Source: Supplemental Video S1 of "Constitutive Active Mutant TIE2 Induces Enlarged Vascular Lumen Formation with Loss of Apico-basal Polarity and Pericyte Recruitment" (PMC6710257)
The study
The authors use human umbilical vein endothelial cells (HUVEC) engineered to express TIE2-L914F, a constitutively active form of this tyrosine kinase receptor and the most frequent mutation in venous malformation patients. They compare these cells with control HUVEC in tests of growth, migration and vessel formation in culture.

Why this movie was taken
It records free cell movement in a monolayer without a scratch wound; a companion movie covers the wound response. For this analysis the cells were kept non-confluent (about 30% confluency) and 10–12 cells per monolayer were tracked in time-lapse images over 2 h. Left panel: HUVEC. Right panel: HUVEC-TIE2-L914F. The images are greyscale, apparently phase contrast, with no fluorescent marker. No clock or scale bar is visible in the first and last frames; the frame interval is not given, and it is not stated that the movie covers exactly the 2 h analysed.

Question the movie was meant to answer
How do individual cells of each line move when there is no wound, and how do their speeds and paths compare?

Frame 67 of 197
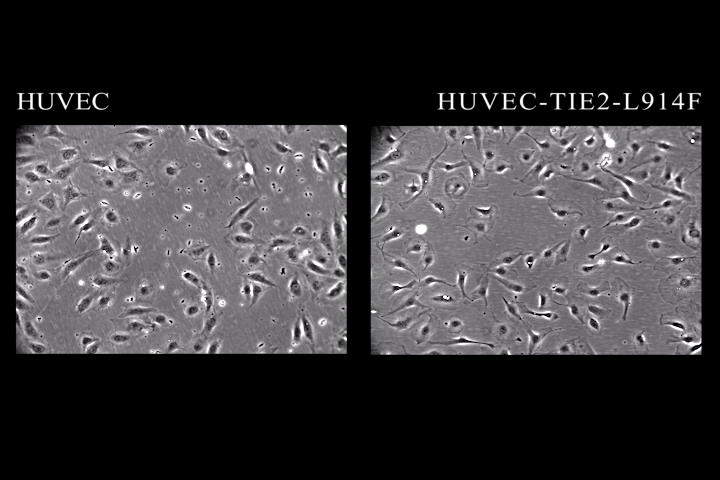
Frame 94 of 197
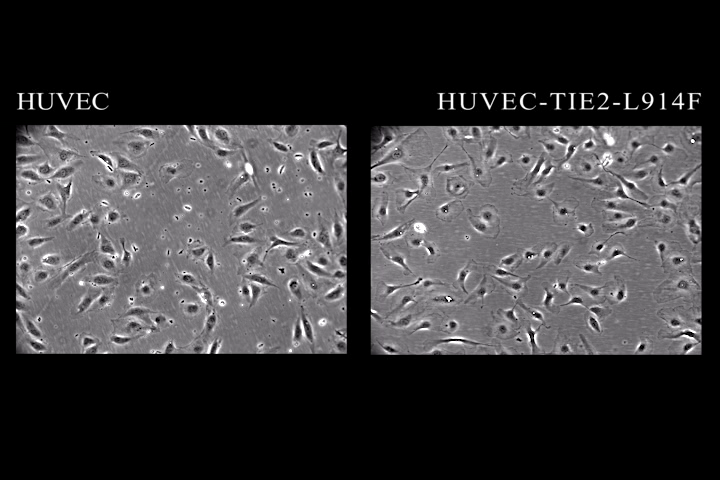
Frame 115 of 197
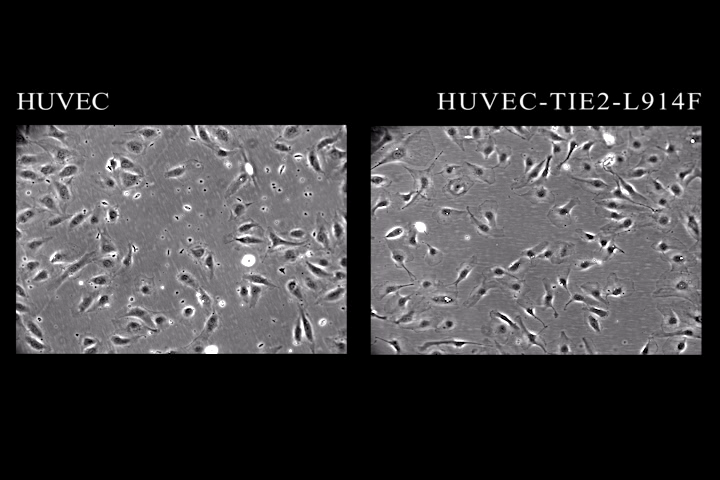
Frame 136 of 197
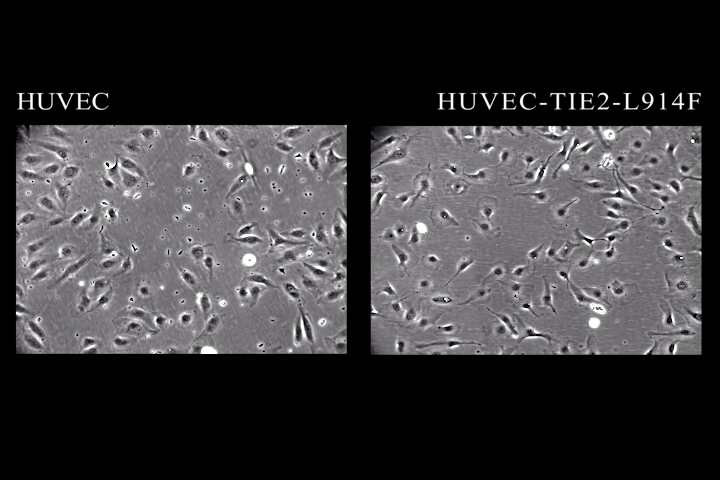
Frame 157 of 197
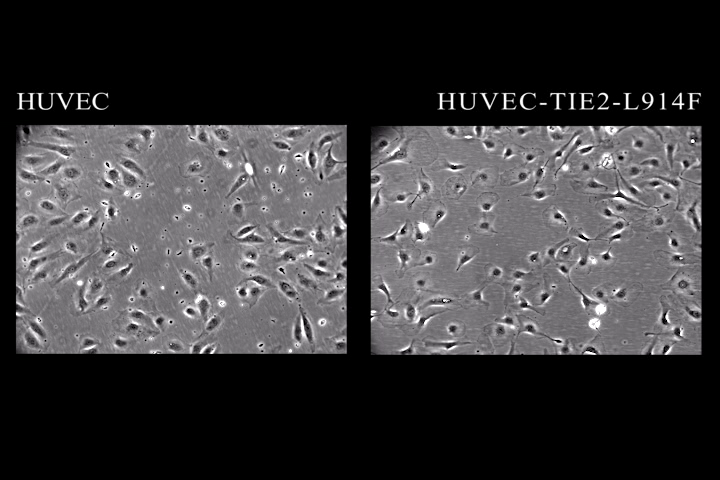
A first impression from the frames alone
One mutant cell cycles through skirt, tail and retraction about three times, and its tail points a new way each time. Frames: the cell's tail points up-left at 67-90, is gone by about 101, regrows up-right by 115-134, is gone by 145, regrows down-right by 157-173 and is gone by 184. The nucleus stays close to one place. Losses are roughly 40-45 frames apart (about 14 new images), and each new tail is turned by about a quarter turn in the same rotational sense. The notes treated this as one reversal. Established: rear adhesion, tension build-up and release can act as a relaxation oscillator, and Rac and RhoA exclude each other locally. Inference: constant TIE2 signalling may spread Rac activity so no front is stable; each retraction resets the margin and the next front forms beside the old one. Three cycles in one cell could be chance.

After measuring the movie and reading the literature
A mutant vessel cell's tail keeps moving round
In one film of vessel-lining cells carrying the TIE2-L914F mutation, one cell grew and lost three tails in turn, each about a quarter turn clockwise from the last, and one of 62 scored mutant cells swung its rear steadily through more than a full circle; no regular beat and no dependable link to the mutation were found.

A migrating cell normally keeps one spreading front and one retracting rear. The reader pointed to a mutant cell that loses and rebuilds its rear three times, each time about a quarter turn on. For this one cell the description holds. The movie has 66 real images, each shown three times. Followed through all of them, the cell carries a tail at 136 deg, then 46 deg, then 305 deg, both steps clockwise. Losses lie about 13-16 images apart.

The mechanism offered fails or cannot be tested. GTPase activity and the role of TIE2 are not visible in phase contrast. Two intervals cannot show a rhythm, and among isolated cells tail losses are irregular in mutants (162 intervals, CV 0.74) and in controls (89, CV 0.83), with no preferred turning sense in mutants (75 same, 81 opposite). Nor is the margin plainly reset: tail 2 condenses from a corner left by an earlier arm, and between tails 2 and 3 the bright rear arc slides round. Two of the three tails meet neighbouring cells, so contact may have placed them.

One other mutant cell gives a cleaner picture. M84 swings its bright rear through 504 deg with a path of 505 deg, almost without reversal, and 489-512 deg in five settings. It is 1 of 62 scored mutant cells with so clean a turn; none of 44 controls qualifies. Several results warn against more. Corrected for being the most extreme of many cells, p runs from 0.018 to 0.316. The focal cell's own winding varies from -95 to -458 deg. A second measure, from the front edge, did not reproduce either rotation, though it was not validated.

A link to the mutation is not shown. Winding of 270 deg or more occurs in 9 of 62 mutants and 1 of 44 controls (p=0.043), but p reaches 0.235 in other settings, isolated cells alone do not differ (p=0.26), and there is one field per line. S2 is too coarse to help.

The paper plots tracks and speeds for this assay, with no difference (Fig. 1C,D), and reads polarity from Golgi staining. It does not report rotating rears. Circulating protrusions are described in other cells (PMC3914813).

Best reading: a loosely fixed rear that moves along the margin, about 0.4 for the focal cell. A decisive step is to score front and rear in many sparse, isolated cells of both lines, with a TIE2-wild-type control and Rac and RhoA sensors.

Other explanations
1. Relaxation oscillator with reset at each loss (first reader). For: two similar intervals in 1 cell. Against: two intervals cannot show a period; 162 mutant intervals are irregular (CV 0.74) and 75/81 turns show no preferred continuation, near controls; tail 2 grows from a surviving corner, so the margin was not reset. The detector also counts neighbours' processes and would dilute a real rhythm. Probability 0.1.
2. Contact-guided tails. For: 2 of 3 focal tails meet neighbours. Against: tail 2 does not. The population test was below chance in both panels (0.09 and 0.12 against 0.167), but it misses near neighbours and does not decide. Probability 0.2.
3. Independent repolarisations in a cell chosen for its look. For: two successive turns share a sense half the time by chance; the population shows no excess of steady turners (2/62 with p<=0.05). Against: the rear arc is seen sliding between tails 2 and 3, and tail 2 uses an old corner. Probability 0.28.
4. Artefact. Duplicated frames explain the spacing of the file only; the cell is followed image by image. Probability <0.02.
5. Mutant-specific effect (separate question). For: winding >=270 deg in 9/62 mutant and 1/44 control cells, p=0.043; rear wander 7.4 against 3.9 deg per image. Against: p ranges 0.014-0.235 over five settings; 2/35 against 0/30 without ambiguous cells; isolated cells p=0.26; high values in M60 and M77 come from debris and crowding; one field per line. Isolated control C109 also elongates, retracts and reorients. Not shown.

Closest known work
Nearest opened: PMC3914813 (passages). It states that protrusions travelling along the cell perimeter have been observed, cites lateral waves around the circumference of many spreading cells, a lamellipodium travelling around a circular Drosophila cell after PAK3 depletion, and frequent lateral lamellipodia with constitutively active Rac. Same: a front that circulates. Left as new: only an instance in TIE2-L914F endothelial cells (one steady case, M84) and one cell with three tails in successive directions.
Also opened in passages: PMC10014943, Rac-Rho-paxillin model with relaxation and mixed-mode oscillations and frequent direction changes in CHO cells; PMC7380942, periodic GTPase waves and rear retraction, several fronts predicted at low ROCK; PMC7463699, FAK-depleted fibroblasts cannot stabilise a rear and become bipolar; PMC11303492, TIE2-L914F iPSC endothelial cells, more migration and poor flow alignment. None shows serial rotating tails in the passages read.
Abstract only: PMC6799977, relaxation-oscillator waves coupled to cell mechanics; PMC6527183, endothelial chirality on micropatterns.

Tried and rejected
Threshold-based tail length broke up at thin tails and was replaced by a radial-ridge detector, which recovers all three focal tails but also neighbours' processes. Ungated halo winding gave -817 deg for the focal cell, inflated where the rear signal vanished; gating gave -456, and five settings gave -95 to -458, so focal winding is not used as proof. The front-edge measure contradicted the halo measure and was not validated, so it counts against but does not settle. M60 and M77 were rejected as rotation after viewing. M51 is no longer claimed because its sign is not stable; M88 (+273 to +300, path 510-702) turns counter-clockwise only in part. M91 met the full-turn criterion in one setting of five and was not viewed. The neighbour-direction test was judged biased. S2 is too coarse. The frame interval is not given, so no times in minutes are stated. Of ten literature searches, several on rotation returned largely unrelated physics papers (for example), so absence of a closer precedent is weak evidence.

